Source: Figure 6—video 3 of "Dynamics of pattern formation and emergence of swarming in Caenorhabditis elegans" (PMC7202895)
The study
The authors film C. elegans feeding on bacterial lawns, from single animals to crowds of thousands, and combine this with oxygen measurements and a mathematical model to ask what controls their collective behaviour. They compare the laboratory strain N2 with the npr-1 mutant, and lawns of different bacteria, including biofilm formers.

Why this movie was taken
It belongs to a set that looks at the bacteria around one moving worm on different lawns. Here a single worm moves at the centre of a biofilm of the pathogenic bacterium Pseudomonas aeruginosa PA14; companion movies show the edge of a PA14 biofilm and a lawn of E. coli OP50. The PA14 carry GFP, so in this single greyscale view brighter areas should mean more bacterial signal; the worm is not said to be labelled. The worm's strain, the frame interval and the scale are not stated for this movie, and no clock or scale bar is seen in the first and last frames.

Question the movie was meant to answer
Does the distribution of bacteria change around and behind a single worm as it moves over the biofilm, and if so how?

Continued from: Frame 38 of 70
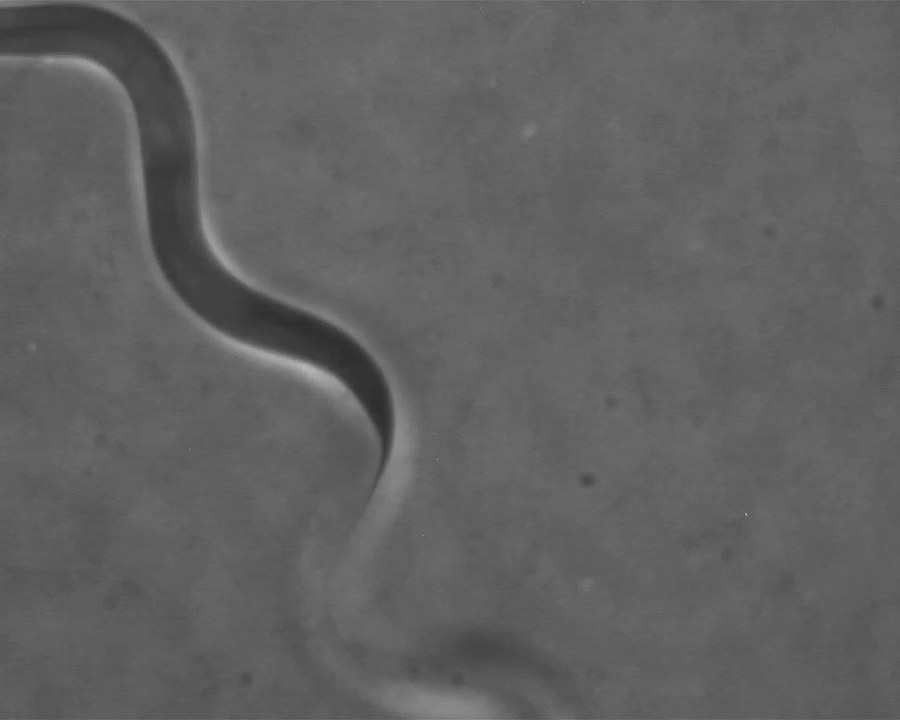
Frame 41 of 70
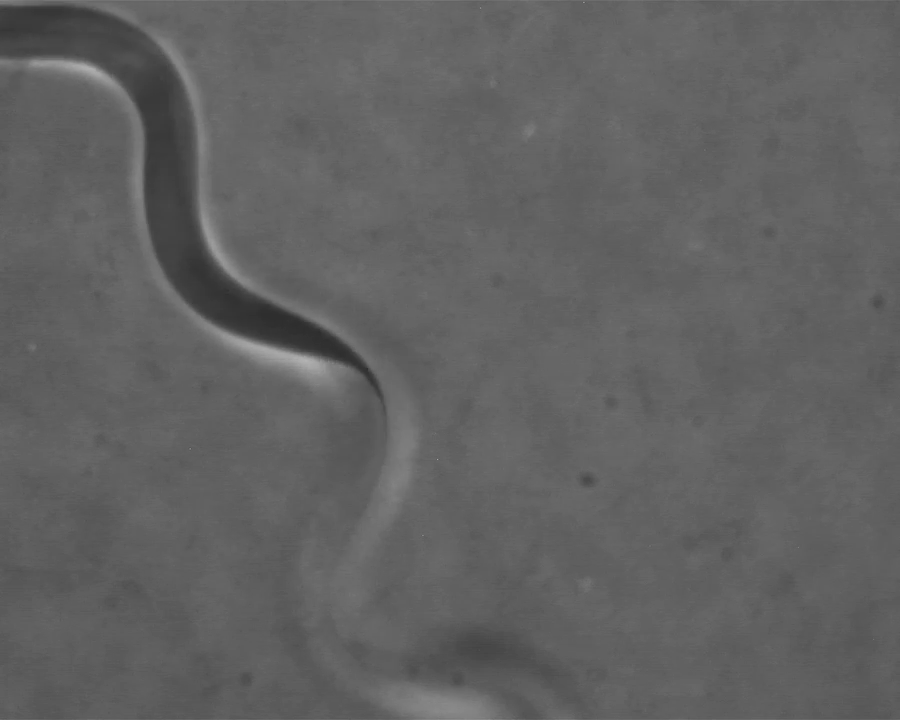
The worm pulls its tail past the apex of this bend, leaving the whole curve empty behind it. Its pale internal patch slides into the bend ahead while the body's curves hold their places, so the front, out of view, still drives the animal along its path with little slip.

The exposed film is brighter than its surroundings, in a band along the outer side of the curve that persists and lengthens forward as the tail withdraws. Because the thin tail runs along the band's inner edge, the band probably lies partly within the groove pressed by the thicker body. Water or loosened matrix and PA14 could fill it, or its slope could bend the light; either way, this is not the bare lane expected from heavy grazing.

Inside the curve, the film stays darker than before the worm came, with no sign of refilling over these few frames. Beyond it, the rim on the next limb ends in a blurred flare where the body narrows. That could be a meniscus collapsing once the body is too thin to hold it, or the start of another band left in the film. The older imprint remains unchanged.

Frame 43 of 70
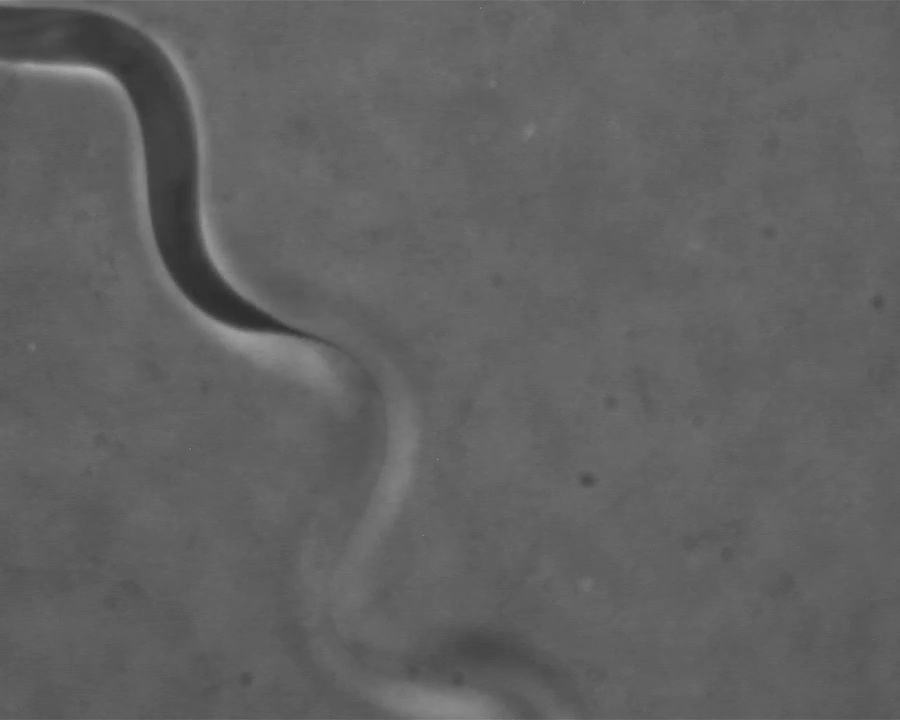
The worm draws its tail around the next bend and uncovers another stretch of track. The tail slides along the curve laid down by the body ahead, so crawling still involves little slip.

As the hind body thins, the bright rim on the outer flank of this bend widens into a broad patch that fills space the body has just left. Its far end holds its place while it lengthens forward with the retreating body, so at least part of it belongs to the film and not to a meniscus carried by the worm. Water, loosened matrix or PA14 could fill the vacated space, or a groove wall could bend the light.

A faint dark zone lies on the opposite flank, a weaker version of the pairing at the oldest bend. As at the earlier bends, the bright side faces back along the path and the dark side faces forward. Unequal displacement of bacteria by the pushing limb would do this, and so would surface relief. The thin line behind the tail is continuous with it and is probably the fine tail tip. The older bands persist.

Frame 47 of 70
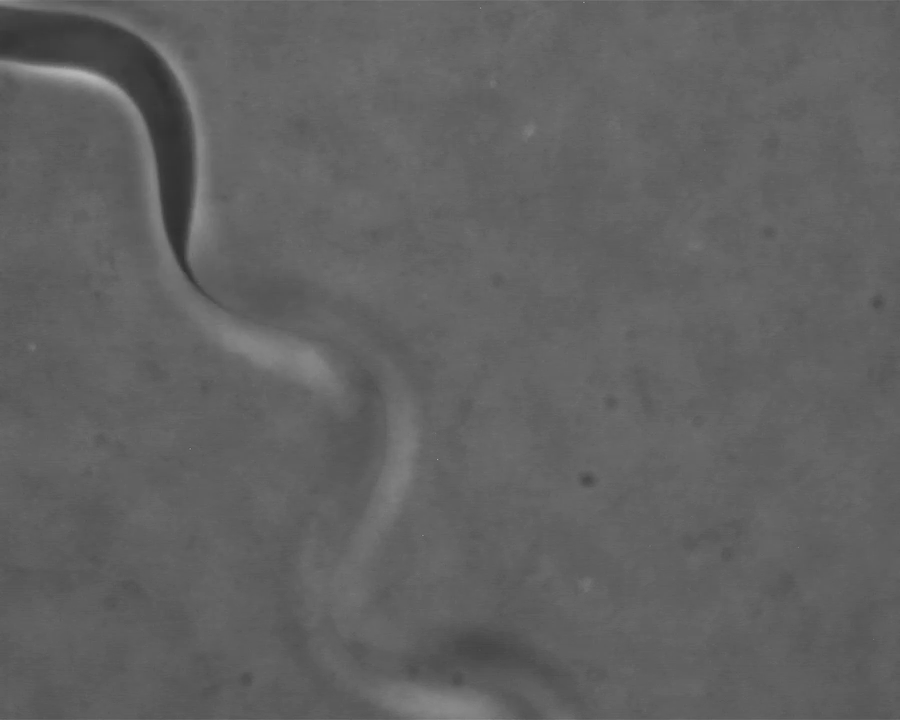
The worm keeps drawing its tail forward around this bend, and the film it vacates holds a lasting mark. The broad bright patch keeps its place and outline after the hind body has left it, then lengthens into a narrower band along the outer flank as the tail recedes. This strengthens the case for a real imprint over a halo or collapsing meniscus. The rim on the forward-facing flank of the same limb, by contrast, is lost as the body thins, and the film there ends darker than before.

The thin line behind the tail advances with it, as the fine tail tip would.

The bright and dark bands at this bend and the oldest one face the same way on the plate, although the bends curve oppositely. PA14 heaped by bending alone is therefore unlikely. A groove or ridge lit from one side would give this pattern, but the worm has also kept one heading, so limbs that push backward against the matrix would give it too. Older bands persist, and no bare lane appears.

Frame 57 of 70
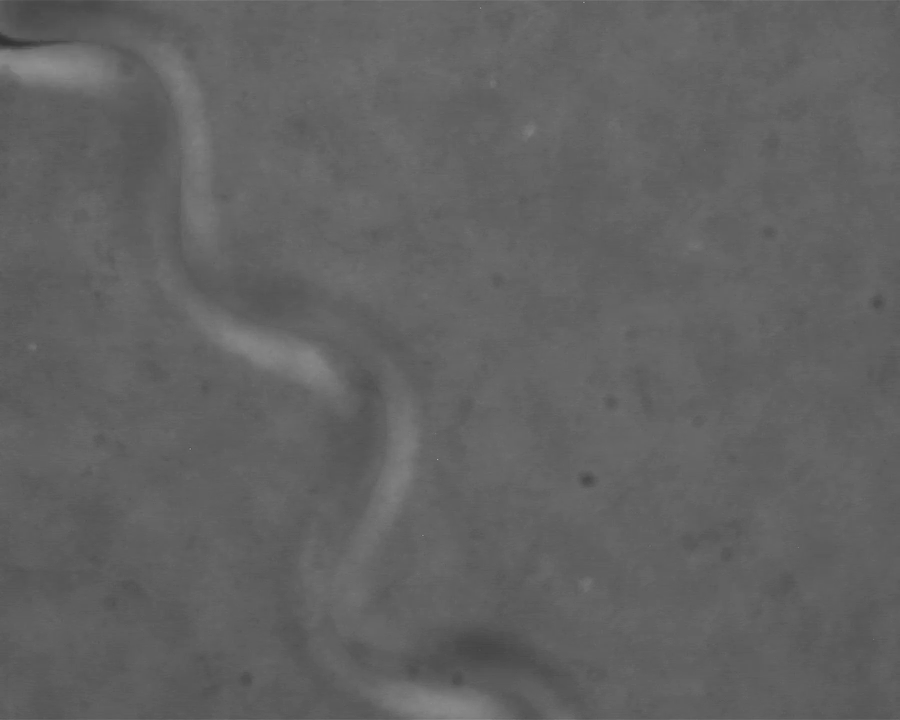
The worm has almost left the biofilm, with only a sliver of tail still in view, and the matrix behind it holds a continuous wave-shaped imprint. As the tail rounded this last bend, a bright band stayed beside the rising limb of the track with a weak dark zone opposite, then the pairing switched flanks past the apex. Older bands hardly changed, so the film relaxes slowly, as expected of a cohesive matrix.

The brighter flank always faces back, away from the worm's overall travel, and the darker flank faces forward. A crawling worm gains thrust by pressing its rear-facing flanks sideways on the surface, and strong coupling lets even small slip produce large traction (PMC13518797). Here the limbs slid backward by up to about a quarter of a body width, so matrix and PA14 were probably heaped behind and thinned in front. Lighting from one fixed side is now less likely: in the companion movie on OP50 a worm heads roughly the opposite way, and the dark zone again lies on its forward-facing flank. That comparison assumes both movies were lit and viewed alike.

The rims share this asymmetry. Rims on forward-facing flanks vanished with the body, as a meniscus would, whereas those on rear-facing flanks, including the inner side of this last limb, stayed as bands. No continuous bare lane appears, so reshaping is clearer here than grazing.

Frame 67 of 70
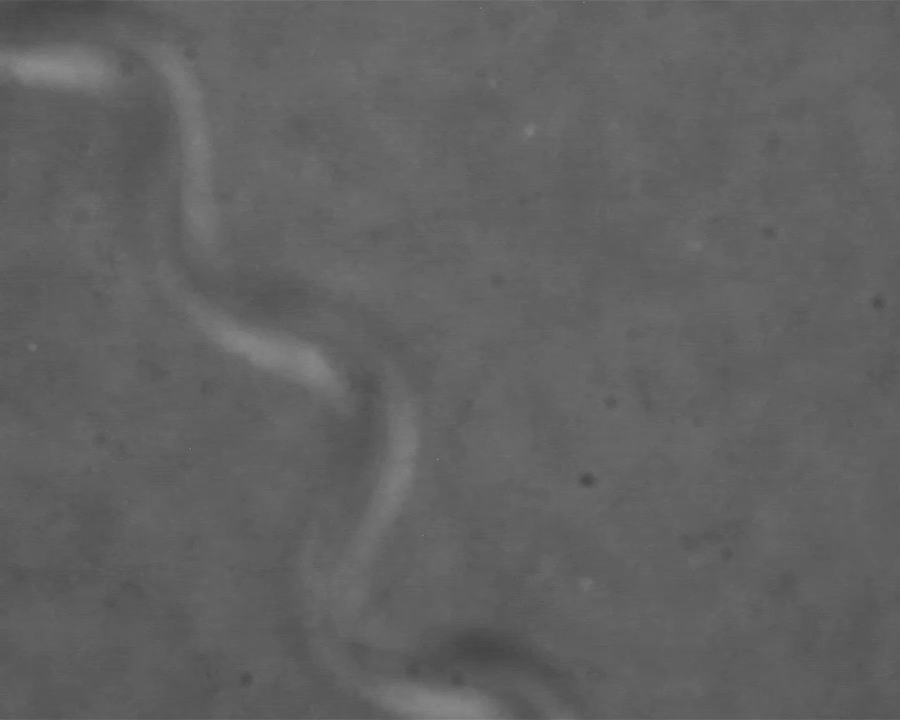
The worm has now left, its last thread of tail gone by about frame 60, and the PA14 film keeps the wave-shaped imprint with no animal nearby. The bright bands and their dark partners hold their places and nearly all their contrast. Those at the oldest bend have lasted since the tail uncovered them around frame 31, so they cannot be a halo around a body.

Only the faintest margins along the newest curve seem to soften, barely beyond flicker. The rims lost with the body behaved like liquid, whereas the bands behave like displaced matrix that has not sprung back. Probably the worm's sideways push made the polymer network yield, though a viscoelastic film that recovers very slowly would look the same over so short a view.

Bacteria do not visibly flow or spread back into the track. The rearrangement therefore lasts on this movie's timescale, but whether the bands are denser PA14, trapped water or sloping relief remains unresolved, and there is still no continuous bare lane to indicate heavy grazing.

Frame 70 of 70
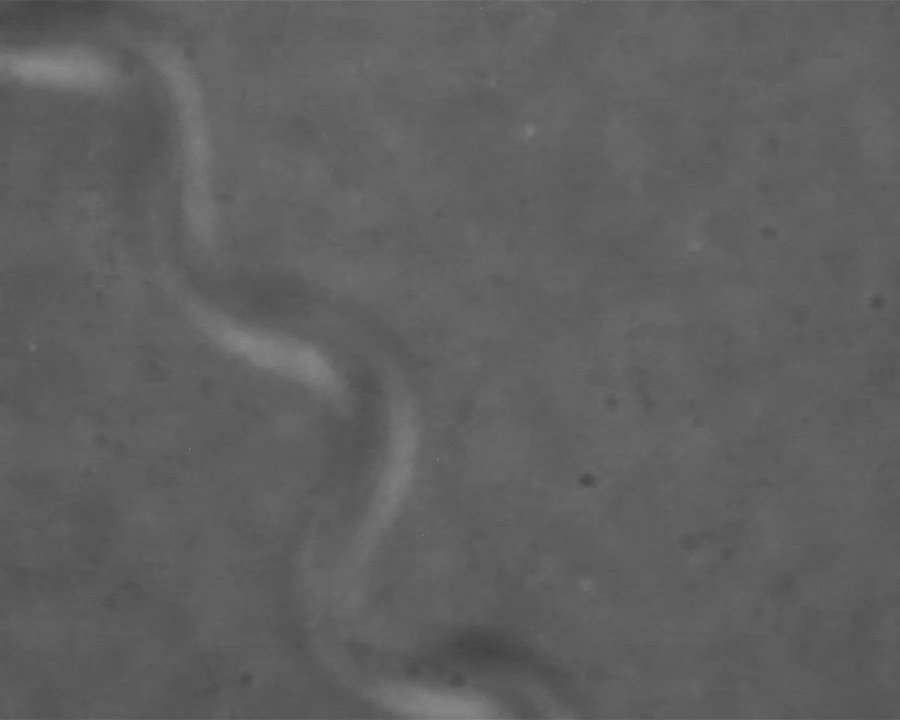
The PA14 film does not visibly change over these last frames. The bright bands and their dark partners keep their places and outlines along the worm's old path; a slight dimming at frame 68 affects the whole view alike and is not a response of the film. The oldest dark zone keeps essentially all the depth it had at frame 33 and the oldest bright band about nine-tenths of its excess. Bacterial growth, swimming or matrix flow has therefore not refilled the track on this timescale, as expected if the matrix holds most cells in place.

On the movie's question, one passing worm leaves a lasting, uneven wave-shaped imprint, while film away from the path looks undisturbed. Over the fully visible part of the path, the brightness gained and lost nearly cancel, which fits material moved from the forward-facing to the rear-facing flanks and not a net removal. Trapped water or surface relief could look alike, since they would only redirect the bacterial light. No continuous bare lane appears, so mechanical rearrangement is better supported than grazing, though light feeding could go unseen.

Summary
*C. elegans* crawls by sending bending waves backward along its body, and the PA14 biofilm, a cohesive matrix held together largely by the polysaccharide Pel (PMC3029257), resists its sideways motion. The frame interval is not stated, and every fifth frame is a repeat, so times are frame numbers.

The film is nearly even at frame 1. The worm enters head first at frame 3, and its body follows the head's path as new bends form at frames 15–33. Slip is small but real: limbs slide backward by up to about a quarter of a body width. As the rearmost limb slides (frames 18–28), a dark zone opens in the film along its forward-facing flank. Bright rims line the body; those on forward-facing flanks vanish as it passes, whereas those on rear-facing flanks stay as bands.

The tail uncovers the track from about frame 31. The paired bands stay in place, strong on some limbs and faint elsewhere. The worm has left by about frame 60, and its wave-shaped imprint persists to frame 70 with hardly any softening. The matrix has probably been pushed and deformed, and the bacteria have not visibly refilled it. Film away from the path looks unchanged.

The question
The distribution of signal does change along the worm's path, but modestly. Bright bands on rear-facing flanks stand roughly a fifth to a third above the film, and dark zones on forward-facing flanks lie roughly a tenth to a quarter below it (frames 62–70). Gains and losses nearly cancel along the fully visible path, so bacteria were probably shifted from one flank to the other, not removed. The light does come from bacteria: in the companion movie at the biofilm edge, the view turns almost black beyond the lawn. Even so, sloping surfaces or trapped water could redirect that light, so the change in bacterial density is likely but not proven. The companion movies differ: on OP50 the worm leaves a continuously bright trench with broad dark zones beside it, and the edge movie's caption says the worm concentrates bacteria there in contrast to this central region. That fits a matrix which limits how far PA14 can be gathered. No continuous bare lane appears, so heavy grazing is unsupported, although light feeding could be missed.

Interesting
1. The bright band switches flanks after bend apexes yet keeps facing rearward, and it is strongest on limbs lying across the overall heading (frame 70). The worm's thrust probably pushes matrix backward. On OP50, a worm heading roughly the opposite way also leaves its dark zone on the forward-facing flank, which argues against fixed one-sided lighting if the two movies were lit alike. Confidence is moderate; a rotated plate would settle the lighting, and embedded beads would show displacement.

2. The oldest dark zone is unchanged from frame 33 to frame 70, and the oldest bright band loses only about a tenth of its excess. The matrix may have yielded or may relax very slowly. Persistence is clear, but its cause is uncertain. Timed, longer recordings on wild-type PA14 and matrix-deficient mutants, with surface-height measurements, would test this.

3. Rims on opposite flanks meet opposite fates: forward-facing rims disappear and leave dark film, while rear-facing rims become lasting bands. A mobile liquid meniscus may line both sides, with displaced matrix added only behind. Confidence is low to moderate, since halos also follow the body. Confocal imaging of GFP with a separate fluorescent dye in the water could distinguish bacteria, liquid and optical effects.

